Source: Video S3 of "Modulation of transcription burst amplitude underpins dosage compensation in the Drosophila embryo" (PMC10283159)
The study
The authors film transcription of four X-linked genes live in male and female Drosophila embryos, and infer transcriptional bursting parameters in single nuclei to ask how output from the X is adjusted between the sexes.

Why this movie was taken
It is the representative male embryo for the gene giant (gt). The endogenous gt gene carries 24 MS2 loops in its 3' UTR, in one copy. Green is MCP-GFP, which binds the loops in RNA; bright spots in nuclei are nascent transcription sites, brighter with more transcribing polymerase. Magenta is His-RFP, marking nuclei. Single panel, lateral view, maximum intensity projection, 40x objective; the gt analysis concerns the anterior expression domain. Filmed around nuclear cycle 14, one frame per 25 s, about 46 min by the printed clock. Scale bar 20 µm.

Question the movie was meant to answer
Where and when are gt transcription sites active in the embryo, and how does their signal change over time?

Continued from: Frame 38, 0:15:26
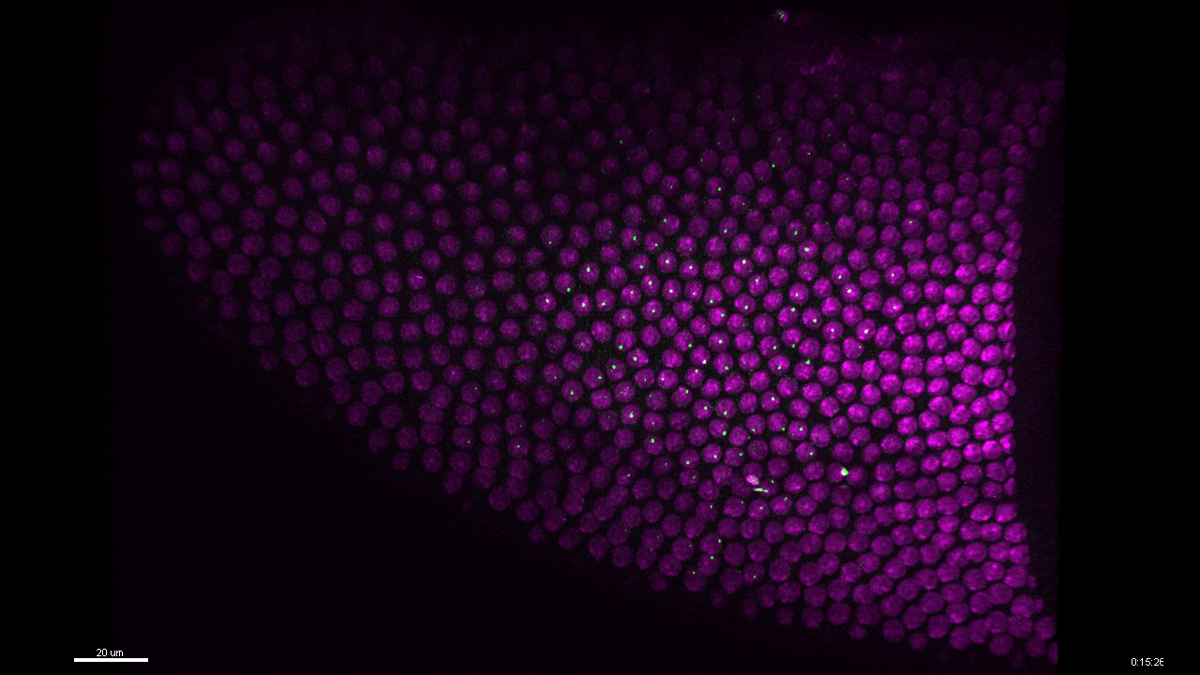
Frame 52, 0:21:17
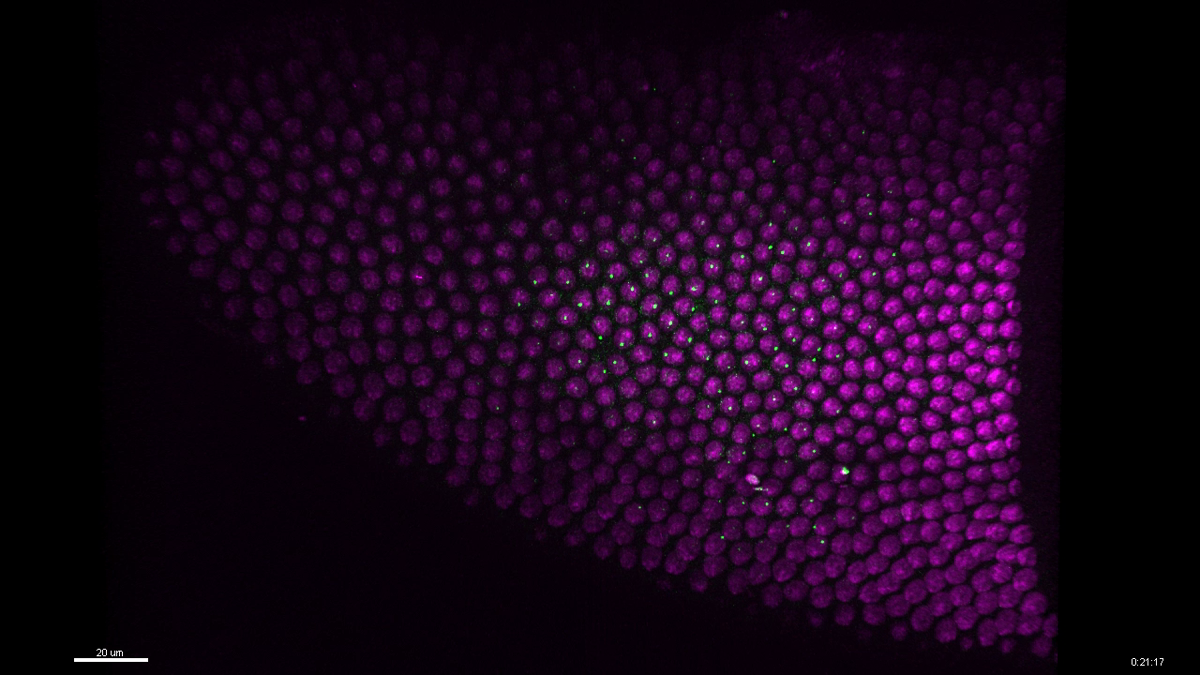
The embryo is sustaining *gt* in much the same anterior band, so the pattern has moved from onset to maintained output. The MCP-GFP spots still mostly come one per nucleus, while nuclei at the pole and posterior edge remain silent after nearly six more minutes. This strengthens the case for patterning over delayed restart.

The band is not fixed. Several spots on its anterior side in the lower half of the embryo have gone by 21:17, leaving most of those toward the lower margin somewhat farther back. Repressors or changing activator input may be refining this edge. Within the band, some spots dim or disappear while neighbours light up, consistent with bursting, although focus could contribute.

From about 18:21, fine MCP-GFP grains build up around the active nuclei, including between them. Because the 3' UTR loops remain in finished mRNA, these are probably exported *gt* transcripts accumulating in the cytoplasm.

Nuclei keep their spacing and show no recondensation, fitting the long interphase of cycle 14.

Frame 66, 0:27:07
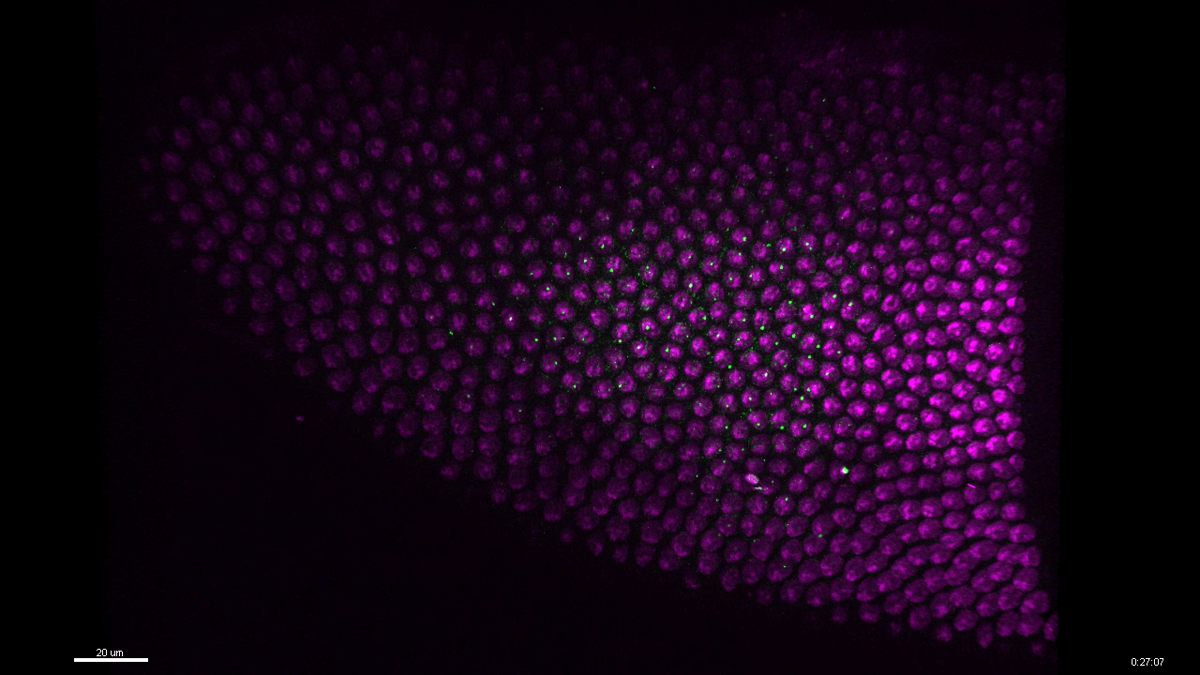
The embryo keeps *gt* firing strongly through the middle of the band, but by 27:07 output is just past its peak. Bright MCP-GFP spots are most numerous from about 23 to 26 minutes, then begin to fall. Toward the lower margin the spots dim from about 24 minutes and drop from a dozen or so to about nine, still clearly present. The sparse spots along the upper margin change little. Activator input may be falling or repressors acting toward the lower margin, although it lies on the embryo's curved flank, where focus could exaggerate the dimming. The rear limit stays roughly fixed along the midline, with few active nuclei beyond it.

A few scattered nuclei ahead of the band now carry spots. They could be an early sign of the more anterior *gt* expression known from cycle 14, but they are still too few to call a new domain.

His-RFP becomes coarser, with bright patches and darker gaps, especially in posterior nuclei. This probably reflects heterochromatin gathering into chromocentres, as known for cycle 14, rather than mitotic condensation, because *gt* stays active in nuclei with similar patches. Cytoplasmic grains persist around active nuclei, consistent with continued mRNA supply.

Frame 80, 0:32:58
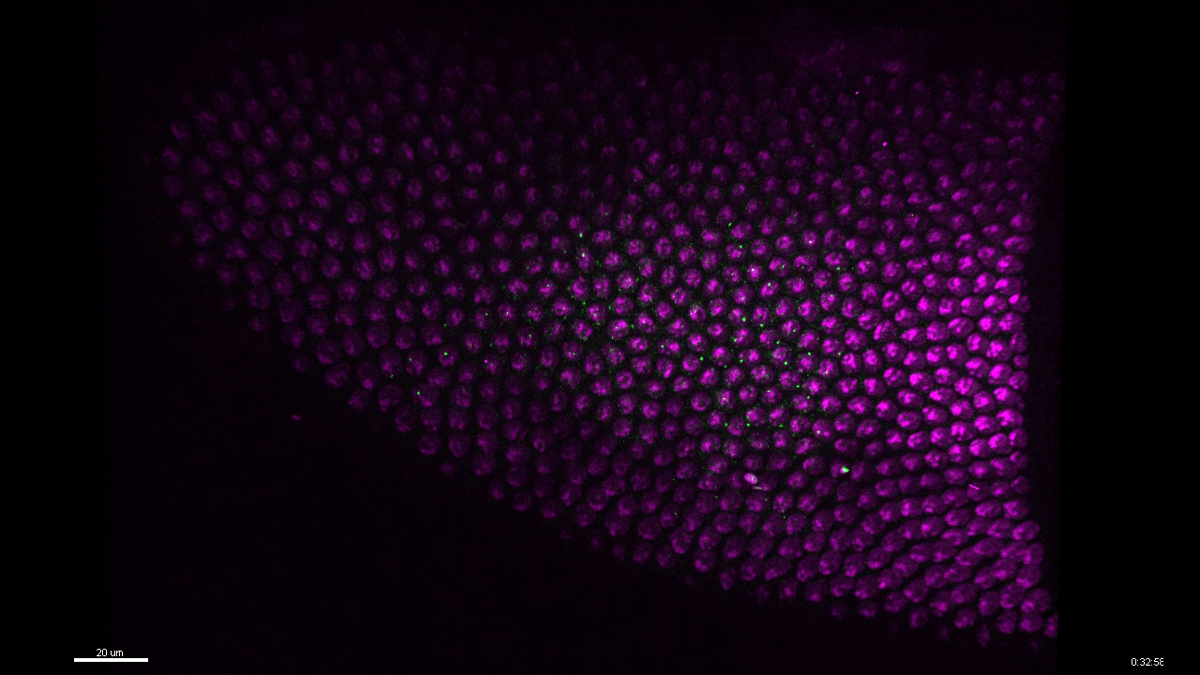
The embryo is lowering *gt* output and splitting it along the axis. Over nearly six minutes the number of bright MCP-GFP spots falls by about half, and those along the lower and upper margins are lost almost completely. What remains lies in a dense posterior cluster, inside the earlier rear limit, and in a looser group at and ahead of the band's front. Between them, a strip about 10 to 20 µm wide starts to empty near 30 minutes and is almost dark by 32:58. In other work, the broad anterior *gt* band is progressively split into two stripes during cycle 14 (PMC8618293), so this is probably the start of that split. Repressors acting in the gap could produce it, but the movie does not report them. Shorter or rarer bursts could explain the general thinning; bleaching or focus is unlikely to explain a loss confined to one strip.

The scattered active nuclei ahead of the band now include a few slightly farther forward, but no separate head domain has formed. Cytoplasmic grains persist, including across the gap, suggesting that earlier mRNA outlasts the falling synthesis. His-RFP patches stay coarse without mitotic plates, so the nuclei remain in interphase.

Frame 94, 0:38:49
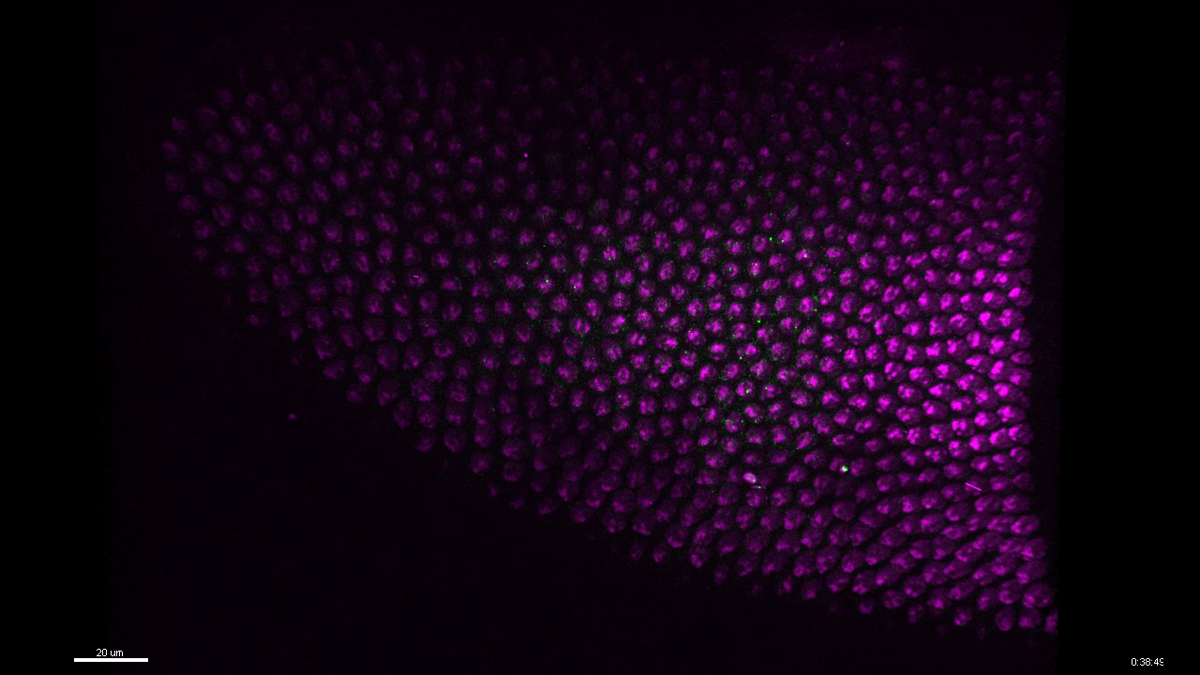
The embryo has brought *gt* down to a low level about 34 minutes after anaphase began. MCP-GFP spots thin out progressively rather than vanishing together, and by 38:49 fewer than a fifth of the peak number of bright spots remain. The posterior cluster holds out longest and now contains most of them, still inside the earlier rear limit. A handful of weaker spots persist in the front group and ahead of it, and the strip between the two stays nearly empty. The two-part pattern has therefore lasted for several minutes while both parts fade, which fits stripe resolution better than chance bursting, with the front part the weaker.

With no mitotic plates, this silencing differs from the first. Falling Bicoid, known in late cycle 14, or accumulating repressors could make bursts rarer or weaker.

Fine MCP-GFP grains still surround nuclei across much of the former band, probably mRNA outlasting its synthesis. Bleaching cannot explain the decline: the MCP-GFP background behind the band has fallen by only about a fifth since the peak, against nearly nine-tenths for the summed spots, although weak sites could now be undetected.

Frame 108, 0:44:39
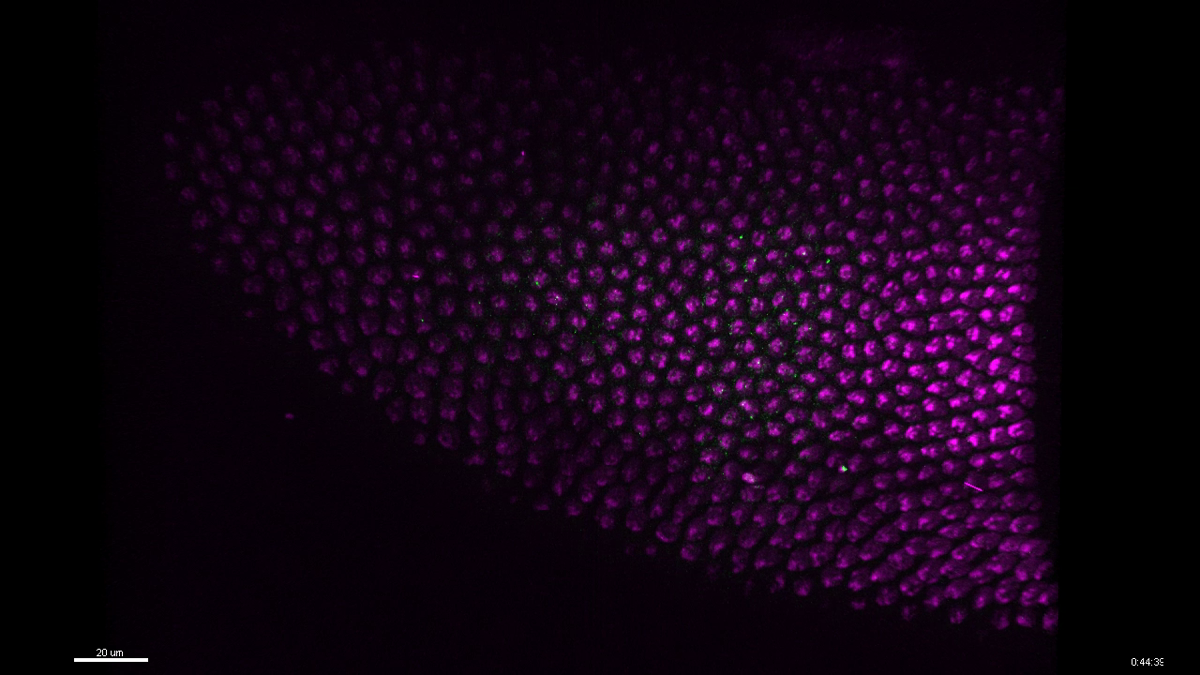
The embryo is holding *gt* at a low, intermittent level rather than shutting it off completely. About fifteen to twenty bright MCP-GFP spots are visible at any time, mostly in the former posterior cluster, with a few in the front group and almost none between. The spots change over a minute or two: about half are no longer detected at the same place 50 to 75 s later, and there are somewhat more around 41:44 than at 44:39. That turnover fits rare, short bursts better than steadily active alleles. Many specks lie at nuclear edges or between nuclei, so they may be mRNA clusters, and the true number of active sites is probably lower still.

Cytoplasmic grains still mark the old band, as they did at 38:49. Residual synthesis or slow mRNA decay could sustain them, and the movie cannot separate these.

Nuclei keep coarse, bright chromatin patches but form no mitotic plates. Their chromatin looks narrower, about 3.5 µm across compared with 4.7 µm at 21 minutes, with only a little of that change in this interval. They are perhaps lengthening inward during cellularization, as known for cycle 14, though a changed focal plane or chromatin clustering could contribute. The array shifts slightly, with no visible fold to suggest gastrulation.

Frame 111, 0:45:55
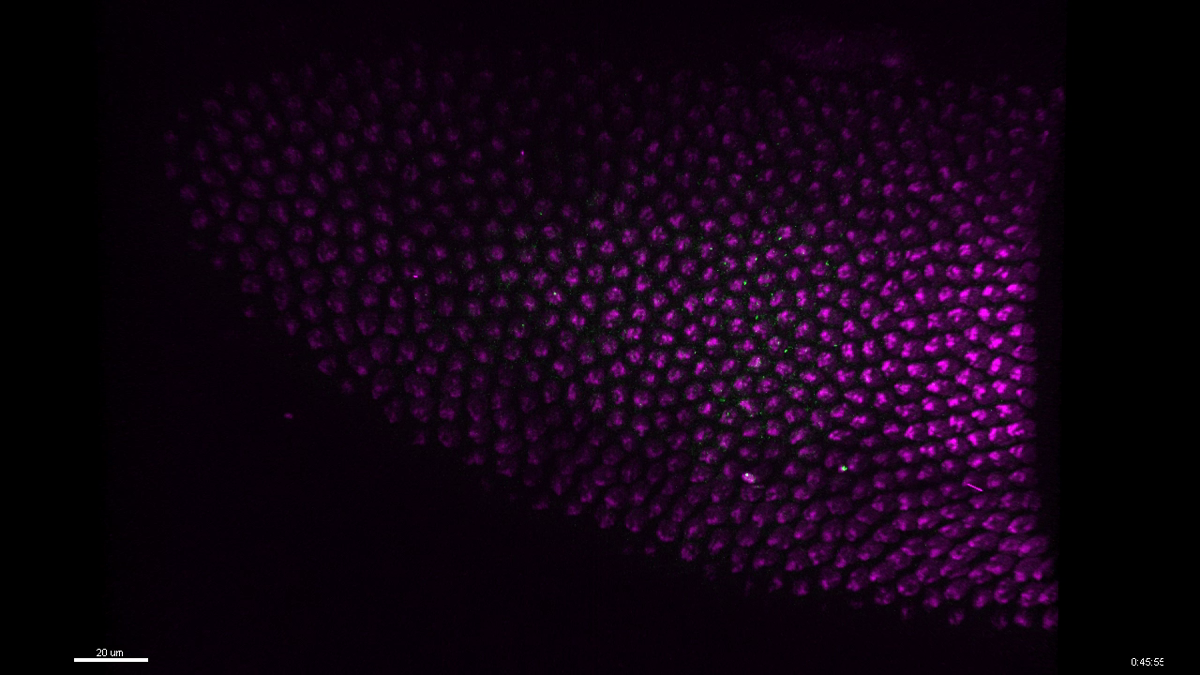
The embryo ends the movie with *gt* still at the low, intermittent level described before. A few weak MCP-GFP spots come and go over 25 to 50 s, mainly within the old posterior cluster, with no net recovery or complete loss. Some lie between nuclei, so not all are transcription sites. The two brightest specks, below the cluster, stay put and are probably not active alleles. Fine grains still surround nuclei in the former band, so probable *gt* mRNA remains where synthesis is now weak.

Nuclei stay in interphase, with no mitotic plates or tissue fold. Toward the lower posterior flank, where curvature tips them sideways, many look elongated, often with bright His-RFP patches gathered toward one end. This fits nuclei lengthening inward during cellularization, with clustered heterochromatin held apically, as known for cycle 14, although oblique projection exaggerates their length.

The single tagged *gt* copy has thus fired mainly in one transient pulse since the division, bounded by anterior patterning and fading last at the rear of its band.

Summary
In the syncytial *Drosophila* embryo, maternal gradients tell nuclei where to transcribe *gt*, while mitosis and the long cycle 14 interphase set when they can. At 0:00, single MCP-GFP spots mark active *gt* alleles in a broad anterior band of prophase nuclei, probably ending cycle 13. As chromosomes condense from the anterior rearward, the spots disappear, nearly all by 2:55. Anaphase starts near the pole at 2:55 and reaches the last nuclei by 5:25; nuclei then decondense, are round throughout the field by 9:35 and stop swelling by about 11:40. The first *gt* spots return at 12:06, with about fifty by 13:21. Activity is sustained, peaks around 23 to 26 minutes and then thins. From about 30 minutes a nearly silent strip separates a posterior cluster from a weaker front group, and by 38:49 fewer than a fifth of the peak spots remain. Weak, intermittent spots persist to 45:55, mainly toward the band's rear. This second decline occurs in interphase, so it probably reflects changing activators or repressors. Nuclei with patchy chromatin later appear to lengthen, fitting cellularization.

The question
*gt* sites are active across an anterior band roughly 100 µm wide, set back about 100 µm from the pole and mostly absent from the rearmost nuclei. The movie answers where and when clearly: active before mitosis (0:00), silent during and just after it (5:25, 9:35), restarted from 12:06, broadly active around 13 to 27 minutes, then sparse and split into two groups (32:58), and weak to the end (45:55). It answers signal change partly. Summed spot signal falls by nearly nine-tenths from its peak, far more than the roughly one-fifth loss of MCP-GFP background behind the band, so bleaching is not the main cause. Focus and curvature still limit judgement at the flanks, and burst parameters need single-nucleus traces. One embryo of inferred sex cannot test dosage compensation.

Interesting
1. *gt* resumes after mitosis in much the same region. Shared positional cues are the simplest explanation, but descendants of active nuclei might also restart sooner. I am confident of the overlap and unsure of memory. Tracking lineages and comparing restart times between neighbours with active and inactive mothers would test this.

2. As activity falls, the band divides in two, with a strip between that stays nearly silent to the end. The study's other anterior *gt* movie shows a similar gap, and splitting of the anterior *gt* band into two stripes is known in cycle 14 (PMC8618293). I am fairly confident of the gap, less of its cause. Live *gt* imaging with candidate repressors removed would test it. Fine MCP-GFP grains, probably exported mRNA, outlast synthesis there, so the RNA pattern lags the transcription pattern.

3. Anaphase reaches the upper posterior edge before the lower posterior edge, so mitotic exit probably has more than one starting region, as when waves come in from opposite poles (PMC3813724). I am moderately confident, since the field is cropped and curved. Whole-embryo light-sheet imaging with a Cdk1 activity sensor could locate the origins.

